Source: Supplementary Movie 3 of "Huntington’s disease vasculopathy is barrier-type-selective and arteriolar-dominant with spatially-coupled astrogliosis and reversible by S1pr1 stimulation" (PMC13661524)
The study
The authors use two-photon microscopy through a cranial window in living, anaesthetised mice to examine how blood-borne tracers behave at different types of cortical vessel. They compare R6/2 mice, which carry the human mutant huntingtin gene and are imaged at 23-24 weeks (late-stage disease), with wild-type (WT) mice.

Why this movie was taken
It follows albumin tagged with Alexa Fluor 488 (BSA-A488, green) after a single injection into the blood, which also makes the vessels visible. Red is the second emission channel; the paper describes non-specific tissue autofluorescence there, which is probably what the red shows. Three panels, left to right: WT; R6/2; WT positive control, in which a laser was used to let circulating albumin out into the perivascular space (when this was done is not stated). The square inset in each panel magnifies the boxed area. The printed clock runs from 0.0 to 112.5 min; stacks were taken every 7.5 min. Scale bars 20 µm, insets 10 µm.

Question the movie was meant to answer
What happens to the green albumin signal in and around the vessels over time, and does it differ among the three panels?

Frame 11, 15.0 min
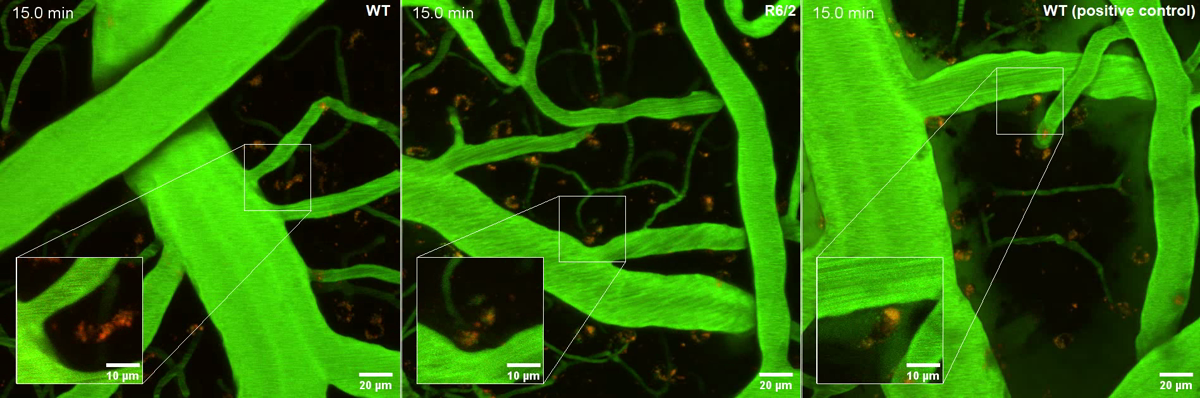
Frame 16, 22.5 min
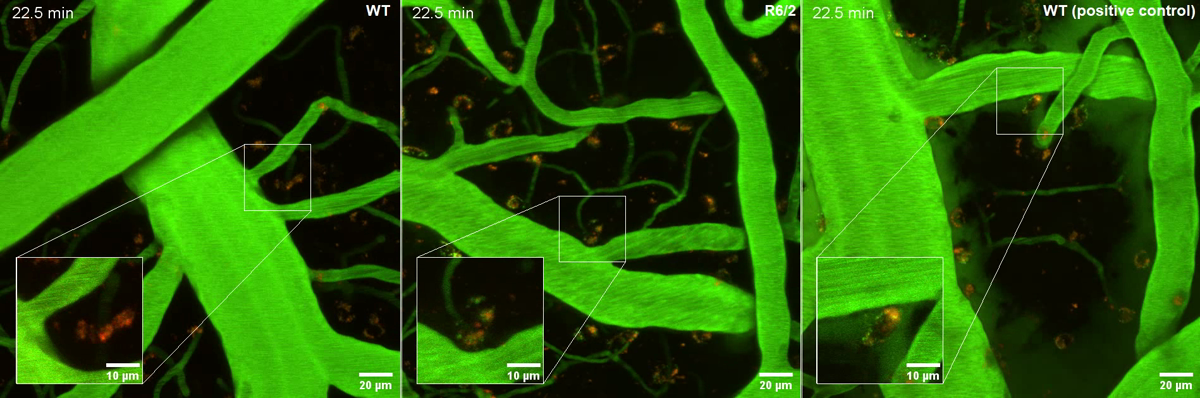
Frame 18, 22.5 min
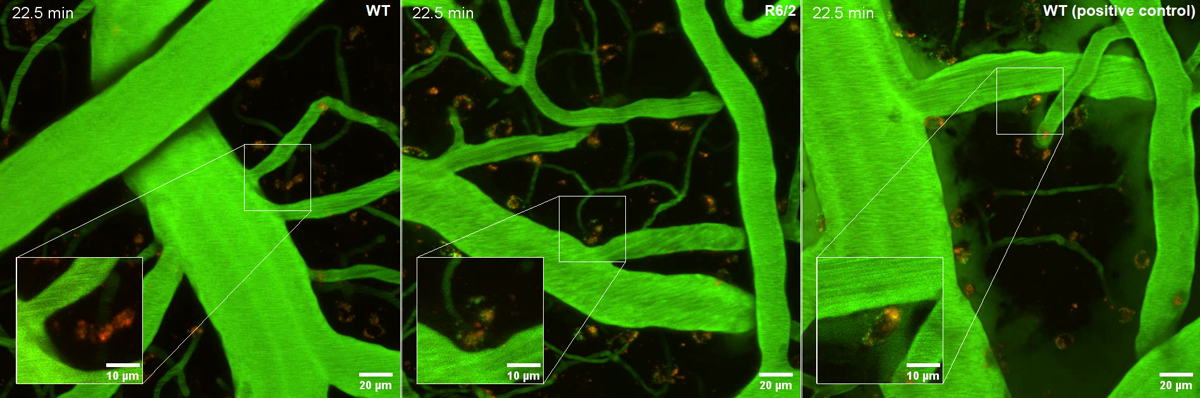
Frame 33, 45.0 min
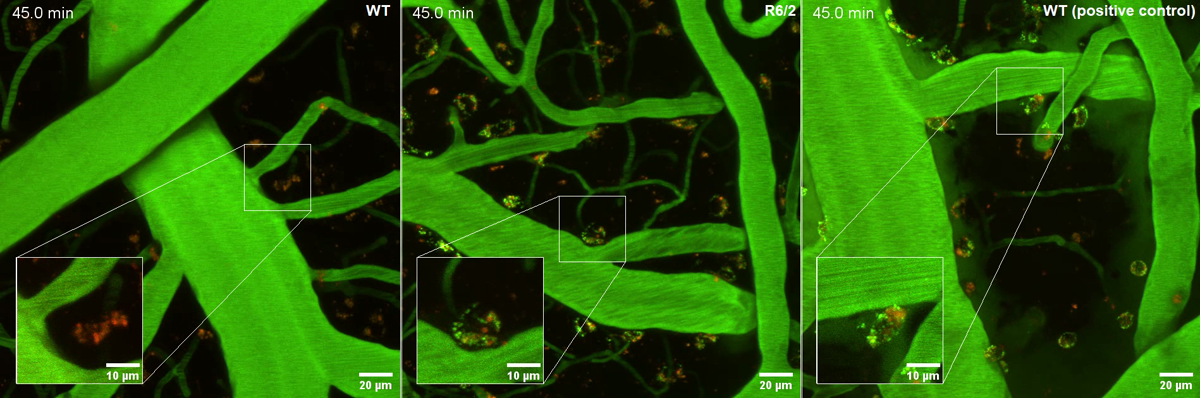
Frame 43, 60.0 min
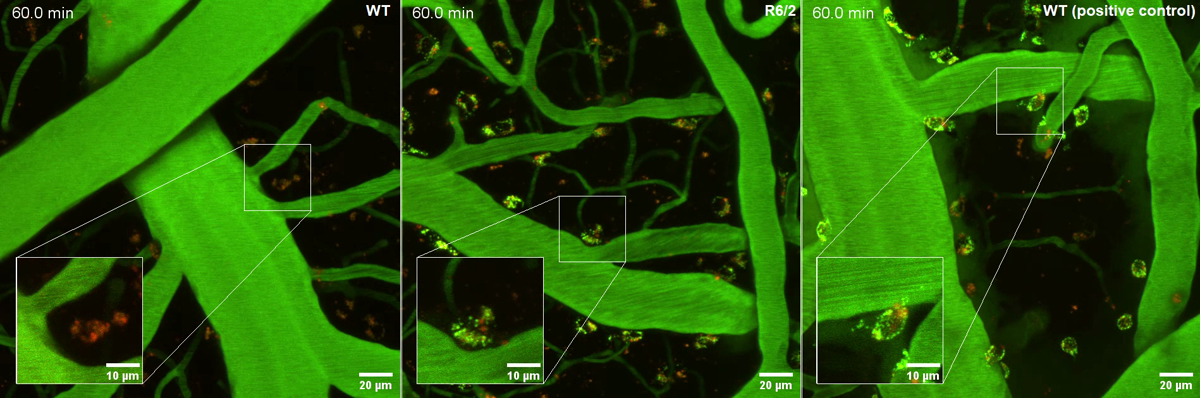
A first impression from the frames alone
A cell first seen as a dark silhouette in leaked albumin then fills with albumin puncta. Seen: at 15 and 22.5 min a small dark oval with no obvious autofluorescence sits in the labelled wedge. Puncta appear at the same place by 30 min, and it is a compact bright body from about 45 min onward. The notes mention a dark oval but do not connect it to a later loader. Inference: the cell's interior excludes albumin at first and gains it by endocytosis, so the puncta are not albumin binding to pre-existing granules. It also suggests that some loaders are not among the autofluorescent cells.

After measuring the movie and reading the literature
Dark shadow beside an albumin-loading cell at crop edge
A small dark shape in leaked blood albumin, cut by the edge of the picture, is joined by bright albumin dots that first appear just below it rather than inside it, and the movie cannot show whether both belong to one cell.

The decisive tests, an uncropped stack and a cell marker, cannot be run, so whether one cell fills or two lie together stays open. The claim kept is narrow: in 1 of 1 object, albumin puncta appear beside a dark shape before any appear within its visible part.

Leaked albumin in the laser-opened wild-type panel outlines cells as shadows, and several perivascular cells then become bright with puncta. The first reader linked one shadow, cut by the left border, to a later bright body. The sequence is real in outline: the shadow has 0.54-0.63 of the surrounding signal at 15-22.5 min, puncta appear at 30 min, and a body grows from 1.4 to 3.3 times background. Drift is too small to explain it, and the visible part had no clear red signal beforehand.

But the shadow does not fill at first. At 30 min 0 of 7 bright pixels lie inside the earlier silhouette, and at 37.5 min 3 of 18; the dark and bright centres are about 4 µm apart. Later the body overlaps part of the old silhouette, which favours the first reader. A dark strip remaining above the body is not evidence either way, because other loaders have equally dark rims.

Two uncropped examples, one each way, show the ambiguity. One loader near (960,250) has a dark lobe beside an autofluorescent pole where puncta start. One shadow at (1039,48) stays dark while a loader travels past it. Of 15 shadows without nearby red signal, only the target became a clear bright body; two others had bright neighbours. Of about 15 discrete loaders, 14 had red signal within 8 px beforehand; the exception is the cropped target. Truncation is the simplest reason it looks granule-free. A possible second exception, near (1030,38), weakened when measured.

Endocytosis is likely from established biology but was not tested. In the inset cell, new puncta overlap older granules at about chance, yet a small shift raises overlap to 0.80 and 0.48 in the first two intervals, so binding to granules is not excluded. None of the 3 other movies shows a comparable leak.

The source paper already reports uptake by cells in the perivascular macrophage niche (Response Figures 5 and 6). Its predecessor PMC6877292 identified them as macrophages, tracer uptake by autofluorescent perivascular scavengers is established, and loss of shadow contrast through dye uptake has been noted. What would be left as new is a shadow-to-loader time course in this niche, which this object does not supply.

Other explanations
1. First reader: one non-autofluorescent cell excludes albumin, then fills by endocytosis, about 22%. For: timing, later partial overlap, no red signal in the visible part; slow polarised filling could start at one rim. Against: 0 of 7 first bright pixels inside the silhouette. The 'not autofluorescent' part: of about 15 discrete loader objects at 82-90 min, 14 had red excess of 17 or more within 8 px at 0 min; only the target did not, and it is the one cut by the border. The 8 px window can catch neighbours, so 14 of 15 is an upper limit.
2. Albumin only binding old granules, 5% or less. The target shows no granules in its visible part. In the inset cell (n = 1) overlap of new puncta with older red granules was 0.20, 0.33, 0.14, 0.06, 0.15 against chance 0.28, 0.23, 0.20, 0.17, 0.20. Against that reading: shifting the mask by up to 4 px raises the first two to 0.80 and 0.48, so movement could hide real overlap. Not excluded.
3. Artefact as full explanation, about 3%: drift is too small and puncta are in both channels.
4. Different depths. Axial resolution about 2.5 µm; maximum projection is stated for the NaFluo leakage data, and I found no statement for this movie. Not excluded; counted with (b). Remaining few percent: other.

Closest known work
Nearest: PMC6877292 (opened), same group and tracer: cells sequestering BSA-Alexa488 are macrophages, not microglia or astrocytes. Left over: only a shadow-to-loader sequence, which this object cannot establish.
PMC5423774 (opened): fluorescent granular perithelial (Mato) cells carry autofluorescent vesicles and take up India ink, horseradish peroxidase and ferritin into vacuoles. Same behaviour, other tracers; no shadow time course in the passages read.
PMC8341626 (opened): cells appear dark in interstitial dye, and a few take it up and 'reduce or abolish the contrast locally'. Same general effect; not this brain niche in the passages read.
PMC10570379 (opened): brain shadow imaging in vivo; no macrophage loading in the passages read.
PMC12713129 (opened): border-associated macrophages quickly take up ovalbumin and dextran, clathrin-mediated endocytosis proposed; harvested cells.

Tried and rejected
Upper wedge at (885-960,20-80) as the intended site: its loaders have red granules at 0 min. (1039,48) as an uncropped silhouette that loads: a neighbouring loader passes it instead. Late dark strip as proof of a second body: rims of other loaders are as dark, dropped. Dim loader at (1030,38) as a granule-free case: red excess 23-27, weakened. Granule-overlap test: near chance but movement-sensitive. Dark-lobe ratio at (955,243): contaminated by vessel light. A check gave no output, rerun as a check. Wider crop in Response Figure 6: same crop.

